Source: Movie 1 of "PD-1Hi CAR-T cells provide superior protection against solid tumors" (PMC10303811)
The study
The authors make mouse CD8 T cells carrying an anti-human-HER2 chimeric antigen receptor (CAR), expand them with anti-CD3 and IL-2, sort the CAR-positive cells into the top and bottom 20% of surface PD-1 (PD-1 high and PD-1 low), and compare their functions.

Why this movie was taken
It is a representative recording of sorted PD-1 low and PD-1 high CAR-T cells, without cancer cells, on a surface coated with the adhesion molecule ICAM-1 and the chemokine CXCL12. Imaging is transmitted light (bright field or DIC), grey, with no fluorescent marker; 10x objective, 37°C, one image every 15 s for about 20 min. The file opens with a title card; an h:min:s clock is printed top right and reads 0:19:45 in the last frame. A scale bar is at lower left, length not given. The last frame is a single panel with no condition label; the two populations are probably shown one after the other, but their order is unsure.

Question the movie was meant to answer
How do CAR-T cells move on this surface, and does movement differ between PD-1 low and PD-1 high cells?

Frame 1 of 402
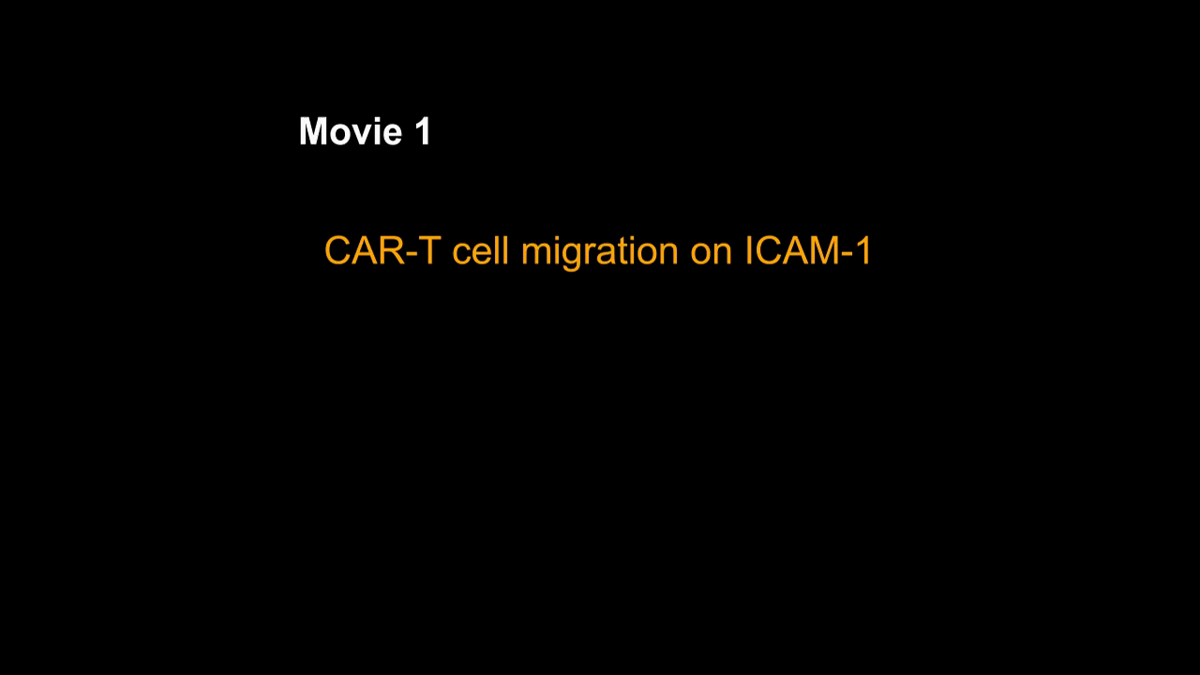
The system is a population of activated mouse CD8 T cells that carry a CAR against human HER2, crawling on a surface that imitates part of a vessel wall or tissue. The immobilised ICAM-1 is the ligand for the T cells' integrin LFA-1, and CXCL12 signals through CXCR4. In other work on T cells, chemokine signalling activates LFA-1 and polarises the cell: actin polymerisation pushes a leading edge forward, LFA-1 bound to ICAM-1 couples actin flow to the substrate, and myosin II contracts the rear and its uropod so that old adhesions release. Such cells typically crawl at roughly ten micrometres a minute, so 15 s intervals should resolve individual steps and turns.

With no cancer cells, the CAR has no HER2 to bind, and PD-1 probably meets little ligand unless neighbouring T cells display PD-L1. Any difference between the sorted populations would therefore more likely reflect their differentiation or activation state than acute PD-1 signalling at a tumour contact.

The state of the cells is still unknown: this opening frame is a title card naming CAR-T migration on ICAM-1, and it shows neither cells nor which population comes first.

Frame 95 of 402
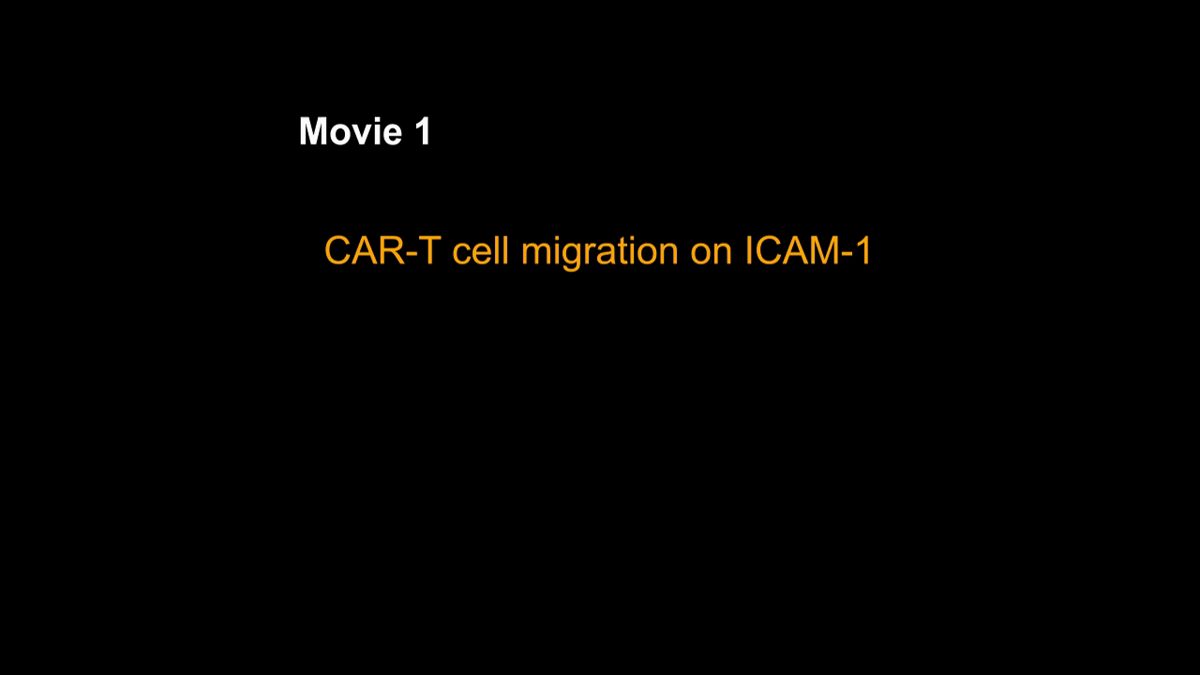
The CAR-T cells have not yet come into view. The same title card is held at both sampled points, so nothing can be said about their adhesion, polarity or speed on ICAM-1 and CXCL12, or about which sorted population comes first.

The unchanged card is not evidence of still cells, because no biological time can be assigned to this stretch. Twenty minutes at 15 s per image needs only about 80 images per population, so much of this 402-frame file is probably title cards or repeated images. Once the cells appear, their crawling speeds should be read against the printed clock rather than the frame count.

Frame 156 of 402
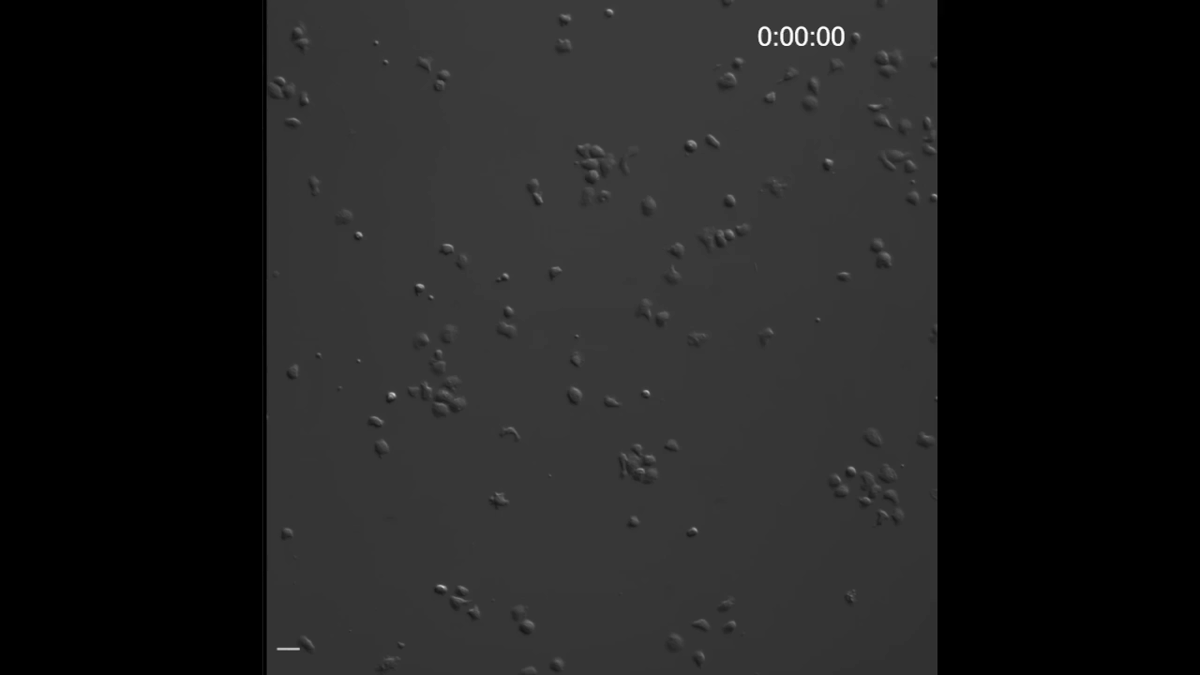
The PD-1 high CAR-T cells come first, as the label before this recording states, and at clock zero many already seem to have engaged the surface. Numerous cells are flattened and low in relief, and others are elongated, crescent-shaped or irregular with short protrusions. This fits LFA-1 holding the membrane to ICAM-1 while actin spreads or polarises the cell, with CXCL12 probably helping. Other cells remain round with sharp relief, so they are probably weakly attached or not yet polarised; the smallest bright spheres could be dying cells or fragments.

Many cells sit in pairs or in clusters of about five to a dozen. Activated T cells express both LFA-1 and ICAM-1 and can stick to one another, which could compete with crawling, but incomplete dispersal or chance settling would look similar. A single time point shows shape, not movement, so whether spread cells are crawling or anchored remains open.

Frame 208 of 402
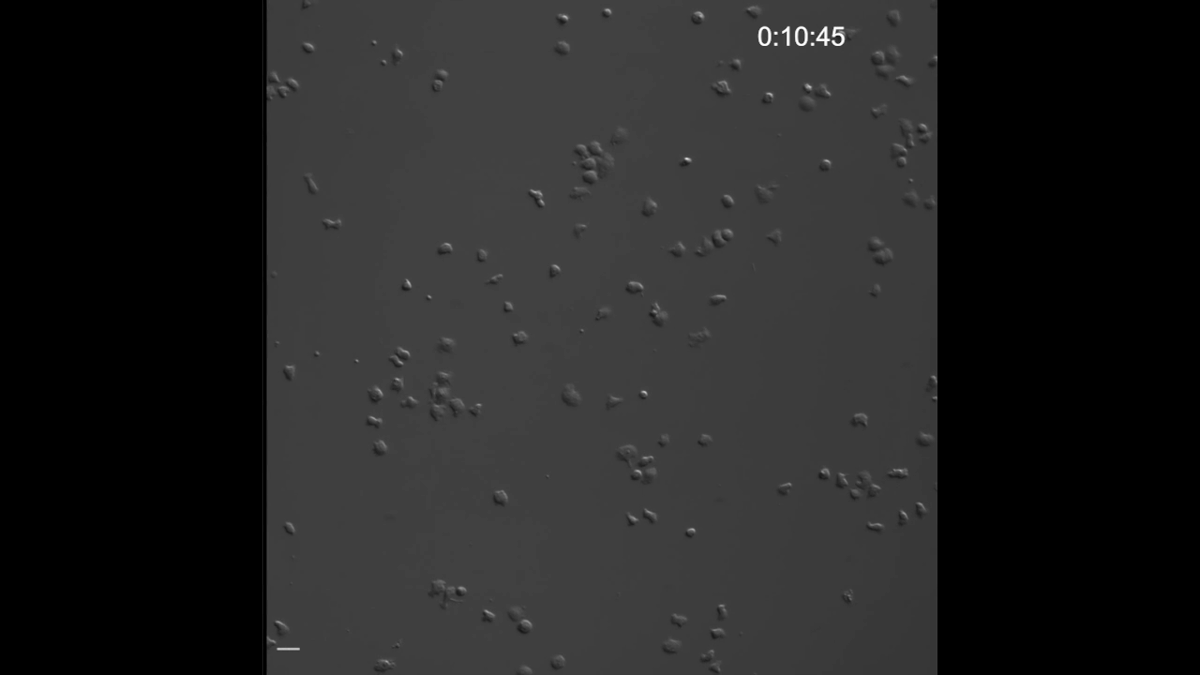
The PD-1 high CAR-T cells are motile, but very unevenly so: over 10 min more than half of the cells that can be followed end within half a cell diameter of where they began, and only about one in ten moves two diameters or more. The crescent-shaped cell shortens, advances stepwise and reaches the neighbouring cluster, a net move of about three cell diameters. A star-shaped cell below it rounds up without travelling, so its cortex remodels without producing net traction. Probably both remodel actin, but only the crawler coordinates LFA-1 grip at the front with release at the rear. One cell in the lowest group keeps a thin process stretched between neighbours, which may be a poorly released rear or a cell-cell tether.

One small, bright, round cell at the left edge is a striking exception. It covers about ten of its own diameters in the first 5 min, much of it alongside two spread cells, and never flattens. It is probably only weakly attached, crawling fast or being carried, so a round outline does not by itself mean a still cell.

At least two other bright, compact cells flatten, which supports late attachment rather than death for these cells. The cluster with the most cells loosens and others shed members, while the compact upper cluster largely persists, so cell-cell adhesion restrains only some cells. Movement has no obvious common direction, as expected if CXCL12 is uniform and stimulates motility without guiding it.

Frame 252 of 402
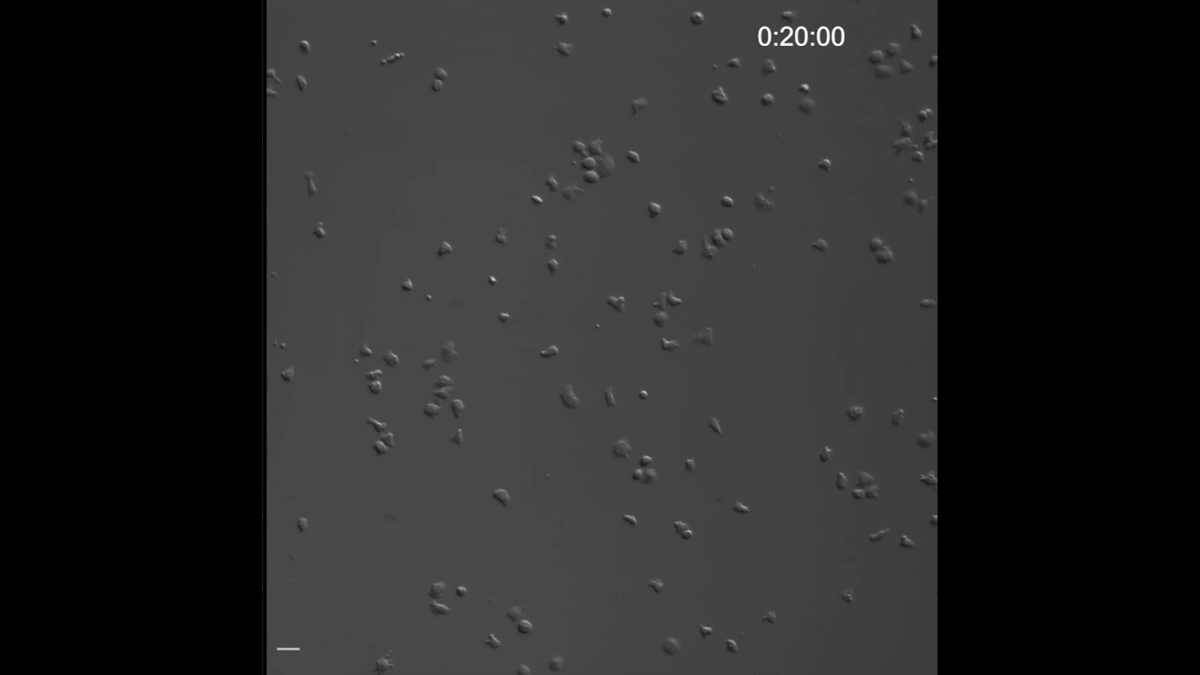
The PD-1 high CAR-T cells remain split into crawlers and nearly anchored cells through 20 min. A bright, compact cell right of the upper cluster elongates and crawls steadily to the cluster's edge, covering four to five cell diameters in about 9 min. If a compact cell is about 10 µm wide, that is roughly 5 µm/min. Such persistence probably requires one dominant actin-driven front and repeated LFA-1 release at the rear.

By contrast, the isolated cell above the lowest-left group becomes half-moon-shaped with almost no displacement, so acquiring asymmetry does not guarantee translocation. More than half of the cells followed again stay within half a diameter over 10 min, isolated ones included, so neighbours alone do not hold them. The compact upper cluster also persists.

Contacts elsewhere turn over: one cell leaves the loose left group while another joins a neighbouring pair. In the lowest-left group, the thin process now clearly belongs to the elongated cell beside the spread cell. It is still out at 14 min and is drawn in by about 16.5 min, which favours a slowly released tail over a lasting tether. In other T cells on ICAM-1, blocking the turnover of LFA-1 adhesions likewise leaves thin trailing extensions (PMC2994845). Crawlers still share no obvious direction. A PD-1 effect cannot be judged without the PD-1 low recording.

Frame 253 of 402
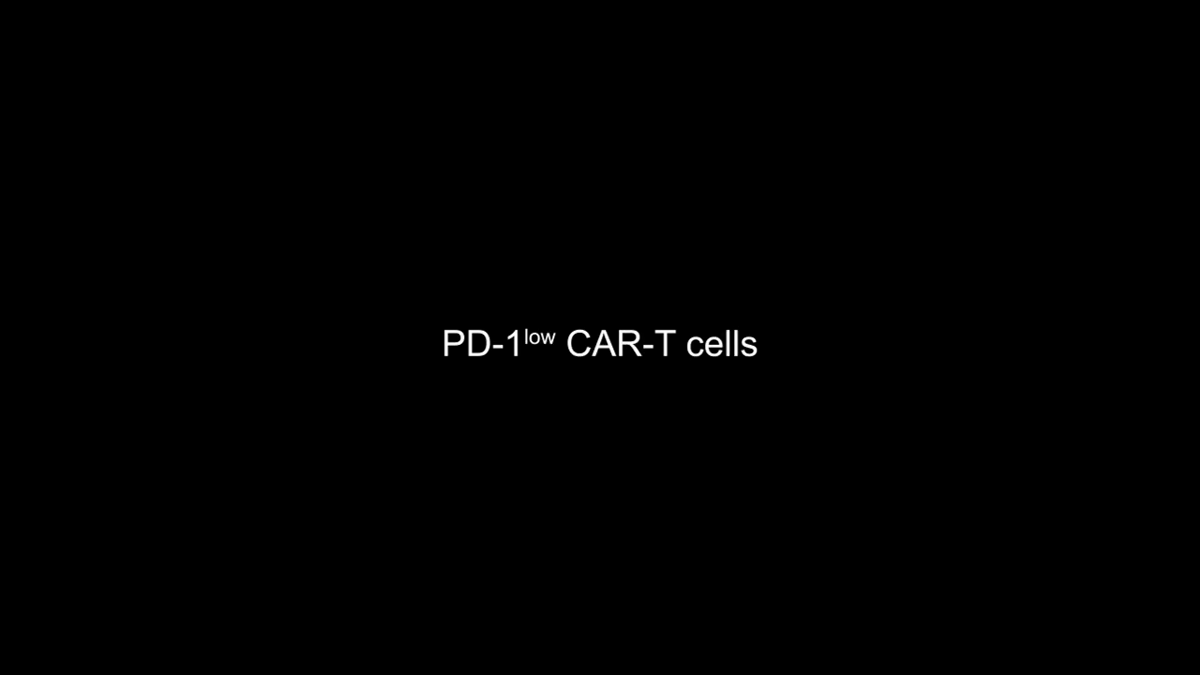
The PD-1 low CAR-T cells come next, as the new label shows, but none are visible yet. The cut from the PD-1 high recording at 20 min marks a change of sample, so the cells' disappearance is not detachment or death. The PD-1 high cells were last seen as a mixture of spread, elongated and compact cells, with some clusters still intact.

The PD-1 low cells came from the same kind of expanded culture, so they probably use the same LFA-1 and CXCR4 machinery. A difference could lie in the fraction of cells that polarise and crawl, in their speed or persistence, or in how firmly they adhere to ICAM-1 and to one another. More travel with similar spreading would suggest better coupling of front protrusion to rear release, whereas more round, loose cells would suggest weaker integrin engagement. Local crowding must also be compared, because clusters can restrain crawling whatever the PD-1 level.

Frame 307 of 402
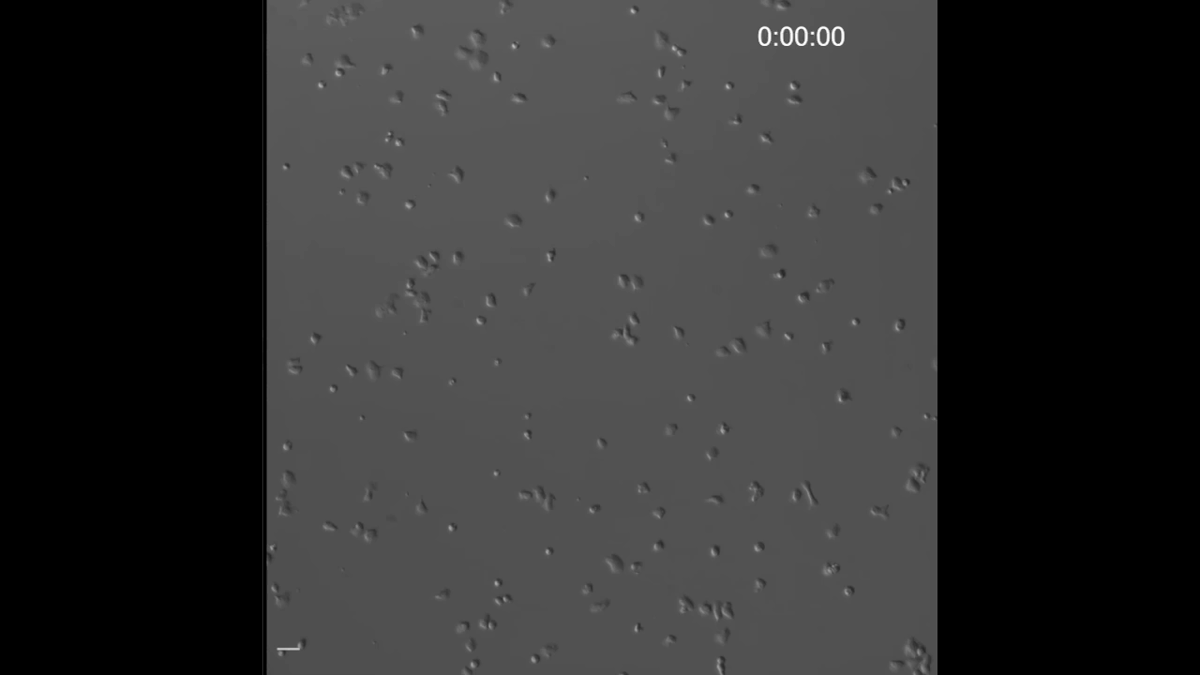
The PD-1 low CAR-T cells have already engaged the surface at their own clock zero. Many are flattened with low relief, and others are angular, wedge-shaped or drawn out, as expected if LFA-1 grips ICAM-1 while actin pushes out protrusions. A minority stay compact and round, so they are probably weakly attached or unpolarised. One cell low on the right is stretched into a narrow bar with broader ends, which suggests that front and rear both hold the substrate; a late dividing cell could look similar.

The same range of shapes opened the PD-1 high recording, so PD-1 low cells show no obvious defect in adhesion or spreading, although a typical isolated cell covers about 15% less area. This field holds more cells, roughly 175 against 130, but they are more evenly scattered: most are single or in groups of two to five, with a few larger clusters. If these cells travel further, emptier space would not explain it, although fewer large clusters might. Whether they crawl cannot be judged from one time point, and unequal plating or settling time could also affect the starting shapes.

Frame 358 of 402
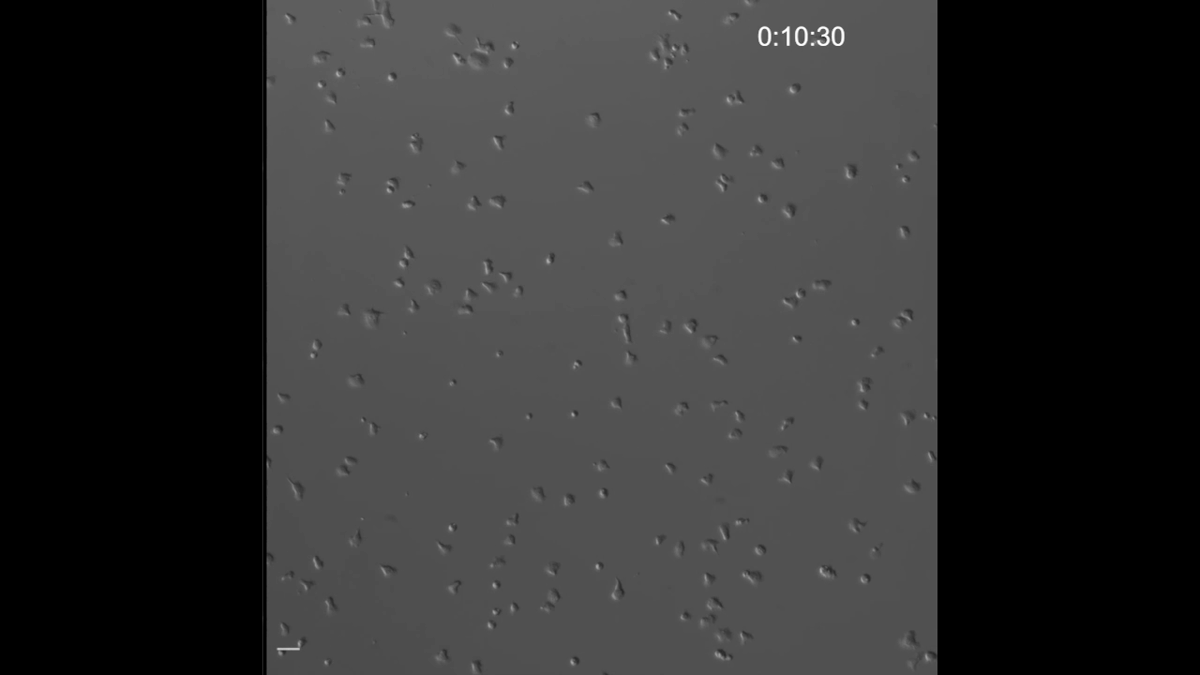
The PD-1 low CAR-T cells are crawling in large numbers, so the field is extensively rearranged by 10.5 min. Of the cells that can be followed, about half travel two diameters or more in 10 min and only about a fifth stay within half a diameter; among PD-1 high cells more than half stayed. One initially compact cell, right of centre, travels steadily for about six cell diameters. If it is about 10 µm wide, that is roughly 6 µm/min. A broad, flattened neighbour advances about three diameters, so spreading does not prevent travel here.

The bar-shaped cell low on the right does not divide: by 3 to 4 min it has a broad front and a thin tail and is moving off, so its stretched shape was probably a crawler with its rear still held. Several other cells now taper into a tail, probably a contracting rear where LFA-1 releases last.

Many cells that stay put are small and round, so they are probably unpolarised, weakly engaged or unhealthy. The left-centre group disperses, while cells gather into a new cluster near the top, so contacts form as well as break. Paths run in opposing directions, which favours undirected motility over a CXCL12 gradient.

More PD-1 low cells turn polarity into displacement in this field. Crowding is an unlikely reason, because this field holds more cells and isolated PD-1 high cells also moved little.

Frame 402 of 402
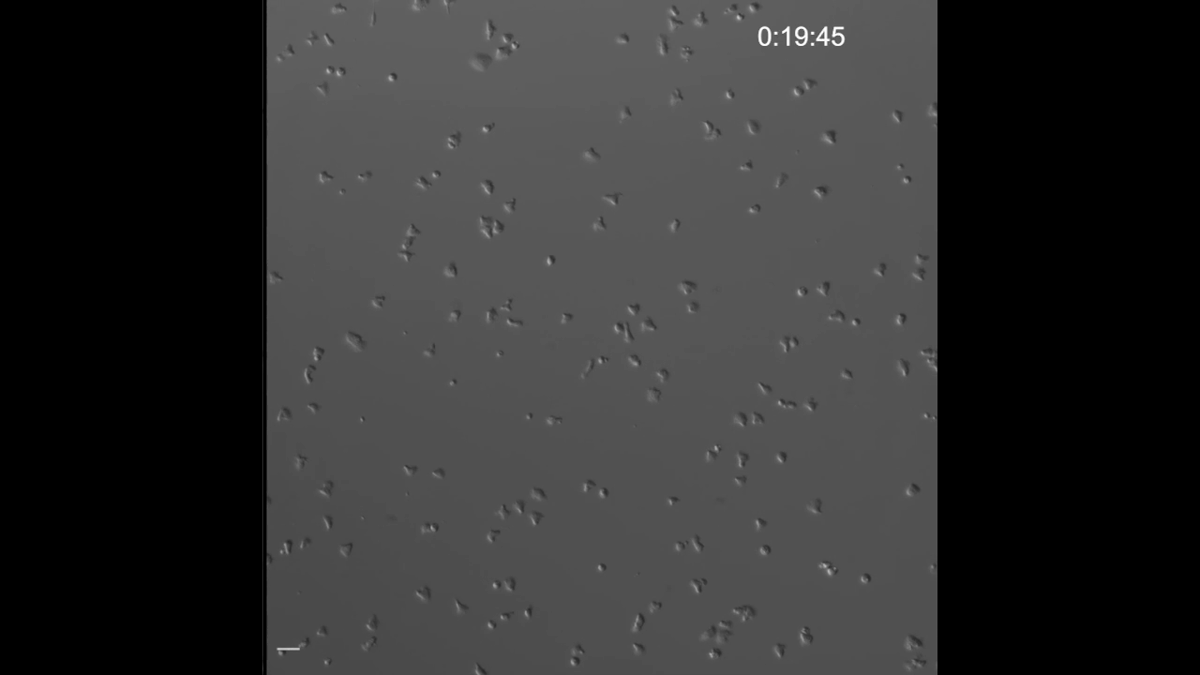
The PD-1 low CAR-T cells keep crawling to the end of the recording, so their motility is sustained rather than a brief response to plating: about half again travel two diameters or more in 10 min. One wedge-shaped cell right of centre advances about three cell diameters over 9 min, passing one small round cell and arriving beside another. Both round cells stay put, as do many others, and cells that stay are typically smaller than those that crawl, which strengthens the case for a non-crawling minority. Roundness alone is not decisive, since one compact, nearly round cell crossed about four to five diameters in 5 min around the middle of the recording.

Contacts are mostly brief. Near that crawler, cells meet and line up by about 15 min, then one separates within a few minutes. The cluster that had gathered near the top also largely disperses, while others form elsewhere. LFA-1 grip and cell-cell adhesion are therefore probably turning over fast enough not to trap most crawlers.

Shape alone still does not predict travel: a bar-shaped cell near the centre remains almost in place. PD-1 low cells include far more active crawlers than PD-1 high cells, and those crawlers are also somewhat faster, by roughly a fifth in path speed. With one field of each, replicates at matched density are still needed to attribute this to PD-1 level.

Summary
CAR-T cells crawl here by coupling actin-driven protrusion to LFA-1 grip on ICAM-1, then releasing the rear. CXCL12 probably promotes polarity and adhesion; these molecular steps are known from other work and are not visible here. The PD-1 high cells, shown first, are already spread, elongated or compact at 0:00, many of them in clusters. Over 10 min a minority crawl several cell diameters, while more than half stay within half a diameter, often reshaping in place. At 20 min the compact upper cluster and several pairs remain near their starting positions, although other clusters loosen and contacts turn over.

The PD-1 low cells also start attached, mostly single or in small groups. By 10.5 min they have rearranged extensively, and crawling continues at the same level to 19:45, when many are wedge-shaped or tailed. Contacts form and break, while a small, round minority stays put. Neither population shows a common direction, which suggests stimulated but unguided motility. Without cancer cells, the difference probably reflects cell state more than PD-1 signalling at a tumour contact.

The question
The movie answers the question clearly for these two fields. Both populations crawl on ICAM-1 and CXCL12 with undirected movement, but PD-1 low cells move much more: compare PD-1 high at frames 156, 208 and 252 with PD-1 low at frames 307, 358 and 402. In 10 min about half of the PD-1 low cells followed travel two diameters or more, against roughly 10 to 20% of PD-1 high cells; about a quarter against more than half barely move. After 10 min, PD-1 high cells still cover about 56% of the area they started on, and PD-1 low cells about 24%. The main difference is the fraction that crawls. Among crawlers, PD-1 low cells are only modestly faster, about 5 against 4 µm/min if a compact cell is 10 µm wide. One small, round PD-1 high cell goes much faster but may be weakly attached and carried.

Crowding does not explain the contrast: the PD-1 low field holds more cells (about 175 against 130), and isolated PD-1 high cells also move little. With one field per population, adhesion, settling time and replicate variation remain open, so the movie cannot show that PD-1 itself slows cells. Frame 253 identifies the second population.

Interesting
1. Isolated PD-1 high cells cover about 15% more area than PD-1 low cells at the start (frames 156 and 307). They could be more recently activated blasts, or simply flatter. Moderately sure of the difference, less of its cause. Measure suspension volume, CD25 and CD44, and spread area at matched settling times.

2. Still cells differ between the populations: in PD-1 low they are small and often round, whereas in PD-1 high they are as large as the crawlers and often spread. PD-1 low cells may stay because they fail to engage, and PD-1 high cells because they hold on too firmly or fail to polarise. Fairly sure of the size pattern, tentative about the cause. Measure adhesion under flow and image active LFA-1 and F-actin while perturbing myosin II.

3. One PD-1 high cluster persists for 20 min (frames 156 and 252), whereas most PD-1 low contacts turn over. LFA-1 binding to ICAM-1 on neighbours could hold it, as in activated CD8 T cell clusters that ICAM-1 or LFA-1 blockade disperses (PMC6143661). Such clusters cannot explain the low motility of single PD-1 high cells. Persistence is clear, its mechanism uncertain. Track contact lifetimes at matched density, using ICAM-1-deficient T cells on the same coating, which spares LFA-1 binding to the substrate.

